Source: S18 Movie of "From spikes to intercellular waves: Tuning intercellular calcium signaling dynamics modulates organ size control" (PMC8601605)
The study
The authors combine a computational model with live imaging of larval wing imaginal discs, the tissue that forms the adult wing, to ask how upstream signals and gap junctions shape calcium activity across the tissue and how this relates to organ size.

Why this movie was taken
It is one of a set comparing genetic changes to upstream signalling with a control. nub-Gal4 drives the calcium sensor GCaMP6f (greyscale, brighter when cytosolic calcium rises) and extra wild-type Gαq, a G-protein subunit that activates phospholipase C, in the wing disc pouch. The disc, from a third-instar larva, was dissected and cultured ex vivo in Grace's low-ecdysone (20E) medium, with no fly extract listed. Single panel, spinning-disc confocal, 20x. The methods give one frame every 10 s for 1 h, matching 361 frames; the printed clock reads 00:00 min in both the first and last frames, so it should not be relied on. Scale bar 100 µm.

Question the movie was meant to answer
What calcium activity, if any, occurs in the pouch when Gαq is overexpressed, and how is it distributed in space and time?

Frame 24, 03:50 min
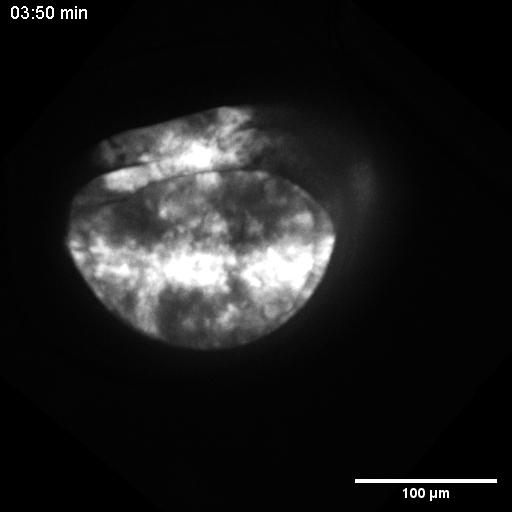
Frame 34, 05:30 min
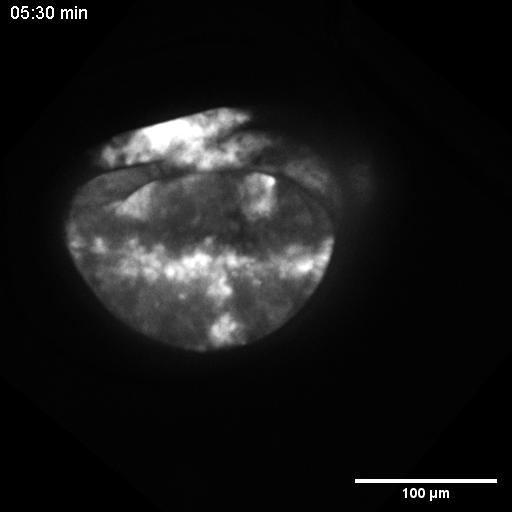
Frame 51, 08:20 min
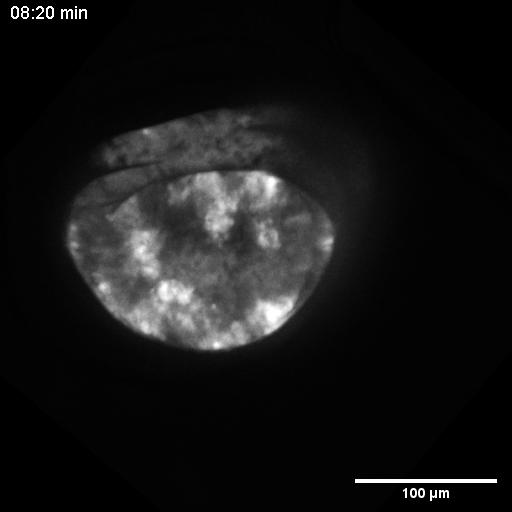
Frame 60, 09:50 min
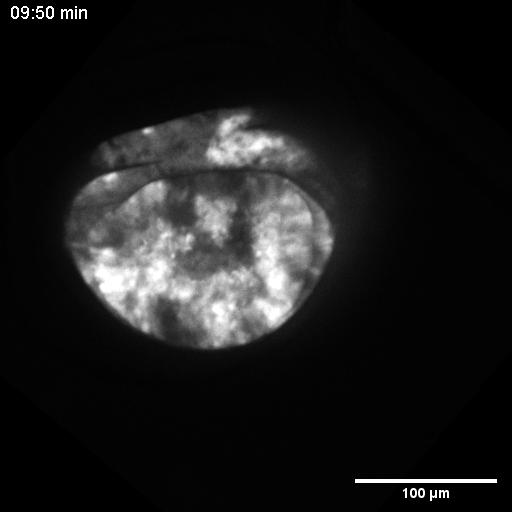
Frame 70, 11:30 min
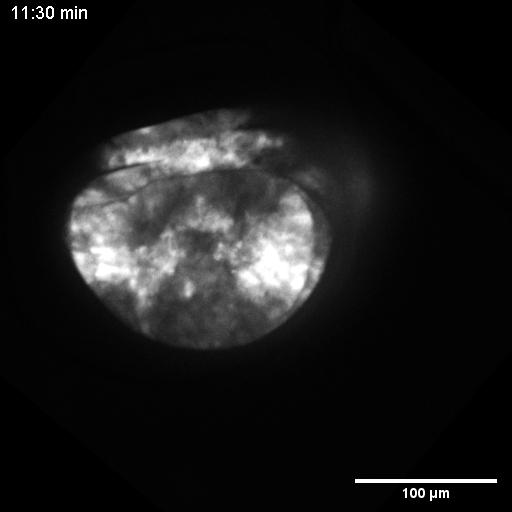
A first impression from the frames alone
Tissue on the far side of the fold appears to share the core's slow rhythm. Seen: broad activity across the fold occurs around 03:20-05:30, 12:00-13:50, 24:00-25:50, 36:00-37:40 and 47:10-53:00. Core elevations occur around 02-07, 12-17, 24-28, 39-42 and 52-57 min. The two series therefore pair one to one, and the far tissue peaks slightly before the core in the last two or three rounds. At other times (29:10, 44:30, 58:10-60:00) it is nearly silent. Small extra foci occur between rounds. Inference: the regions may share slow recovery kinetics, be linked by a weak route around or through the fold, or respond to a common mechanical or medium signal. The notes describe this tissue as having its own episodes and do not compare its timing with the core. Five rounds on irregular rhythms could still align by chance.

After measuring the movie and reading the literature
Folded-off tissue pulses without proven link to core
In one fly wing disc with extra Gαq, tissue across a fold from the wing pouch has five slow calcium episodes that can be paired with five in the pouch centre, but the match is not clearly better than two separate slow oscillators would give by chance, and in at least two of the five rounds the far tissue appears to start on its own.

The wing disc is a folded sheet. The tissue above the fold in this movie is probably dorsal hinge (inferred from position). Does it keep time with the centre of the pouch? There is one Gαq disc, five rounds, and no cut of the fold, so cause cannot be tested here.

The episodes are real, and 5 of 5 pair one to one. The far tissue peaks first in 4 of 5 rounds but rises first in only 3 of 5. Drift, repeated frames, stray light and saturation do not explain this.

A shared rhythm is not supported. Zero-lag correlation is 0.38, p about 0.1; after the opening burst it is 0.33, p about 0.3. Allowing 4 min of lag raises it to 0.74, with p 0.05 by phase randomisation and 0.16 by shifting or when the search over pouch patches is counted. The zero-lag test does detect core and left band, crossed by one wave (p 0.017; 0.032 after the burst). The lagged shift test is too weak to exclude coupling. Onset lags drift from -0.5 to +5 min, and simulated independent oscillators with a common start match this well in 18 to 32% of runs. Other pouch regions have similar intervals at other phases, because a wave moves right to left along the band (Fig 5D').

Some results point the other way. The far-right part reaches phase p 0.029 uncorrected, the whole-map zero-lag test gives p 0.04 with the first burst included, and far-pouch correlations slightly exceed those of distant pouch pairs. The far-left part shows no relation.

Far activity has mixed origins. Rounds 3 and 5 begin as isolated spots in the far tissue; round 4 grows from the strip at the fold. Rounds 1 and 2 were not scored.

Neither of the two testable movies repeats the pairing: in S3 the far tissue is nearly flat for about 25 min, and in S4 the match is not significant. S13 and S15 have no oscillation to test.

The source paper reports periodic Gαq waves and plots the band, excluding the far tissue. Earlier papers give a 13.9 min period and confinement of pouch waves by hinge folds with leakage round their ends. The slow rhythm and regional separation are thus known. What remains is that foci seem to start in hinge, against the published statement, in two rounds of one disc. My best reading is similar intrinsic periods after a near-common start, about 60%.

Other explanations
1. Weak coupling by a route round or through the fold (about 28%). For: in round 4 (1 of 5) the lit strip at the left end of the fold extends along the fold edge at frames 204-214 and then into the far tissue; in round 3 the strip and left pouch edge light together near frames 139-145, and at frames 132-136 the fold edge lights beside an active upper-pouch patch. Waves are known to pass round hinge-fold ends. Zero-lag cross-fold correlation (0.21, 0.14, 0.07 at 20-28, 28-36, 36-45 µm) is no lower than pouch-pouch at equal distance (0.29, 0.13, 0.04), so a barrier is not shown; at 80-150 µm it is slightly higher (0.04-0.07 vs -0.07 to -0.02). Against: far vs core fails the zero-lag tests, far-left does not follow at all, and 2 of 5 rounds start as isolated far foci.
2. Common mechanical or medium signal in every round (about 10%). For: most regions rise in the first 2 min, and the whole-pouch mean has weak later peaks, two of them (24.7 and 52.7 min) close to far peaks. Against: pouch regions are out of phase in later rounds.
3. Optical artefact, drift, focus or bleaching (about 2%). Against: checks.
None of these mechanisms was tested by perturbation.

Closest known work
PMC5317010 (opened by keyword passages; Sci Rep 2017), nearest. Same: regional wing-disc calcium oscillations; pouch waves confined by dorsal and ventral hinge folds but reaching the hinge through fold-free anterior and posterior ends; 5.1 large waves/h in pouch and 3.3/h in hinge. Differs: not this Gαq genotype in the passages read, and it states the hinge did not initiate waves itself. Left as possibly new: isolated foci in the far tissue (probably dorsal hinge, identity inferred) in 2 of 5 rounds of one disc.
PMC4980486 (opened by keyword passages; Nat Commun 2016). Same: nub-Gal4 ex vivo discs, period 13.9 +/- 3.4 min, elevation about 6 min. Differs: GCaMP6s; no comparison across the fold in passages read.
PMC8601605 (source, opened): periodic Gαq waves in pouch; no far-core timing.

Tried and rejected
Stray light from core (background flat); drift and repeated frames; saturation (active-area measure similar); whole-map zero-lag significance (p 0.04 for all frames, 0.25 after 8 min); fold as a special correlation barrier (not seen at matched distance); repeat in S3 and S4: far-core zero lag 0.02 (p 0.49) and 0.48 (p 0.13), lagged p 0.42 and 0.65. In S3 far vs right periphery zero lag is 0.53, p 0.02, one of several uncorrected comparisons. S4 was analysed only from 29 min because the far tissue came into focus late. The S13 value 0.80 reflects slow fading with about 1% residual amplitude, not oscillation; S15 has no far oscillation either.

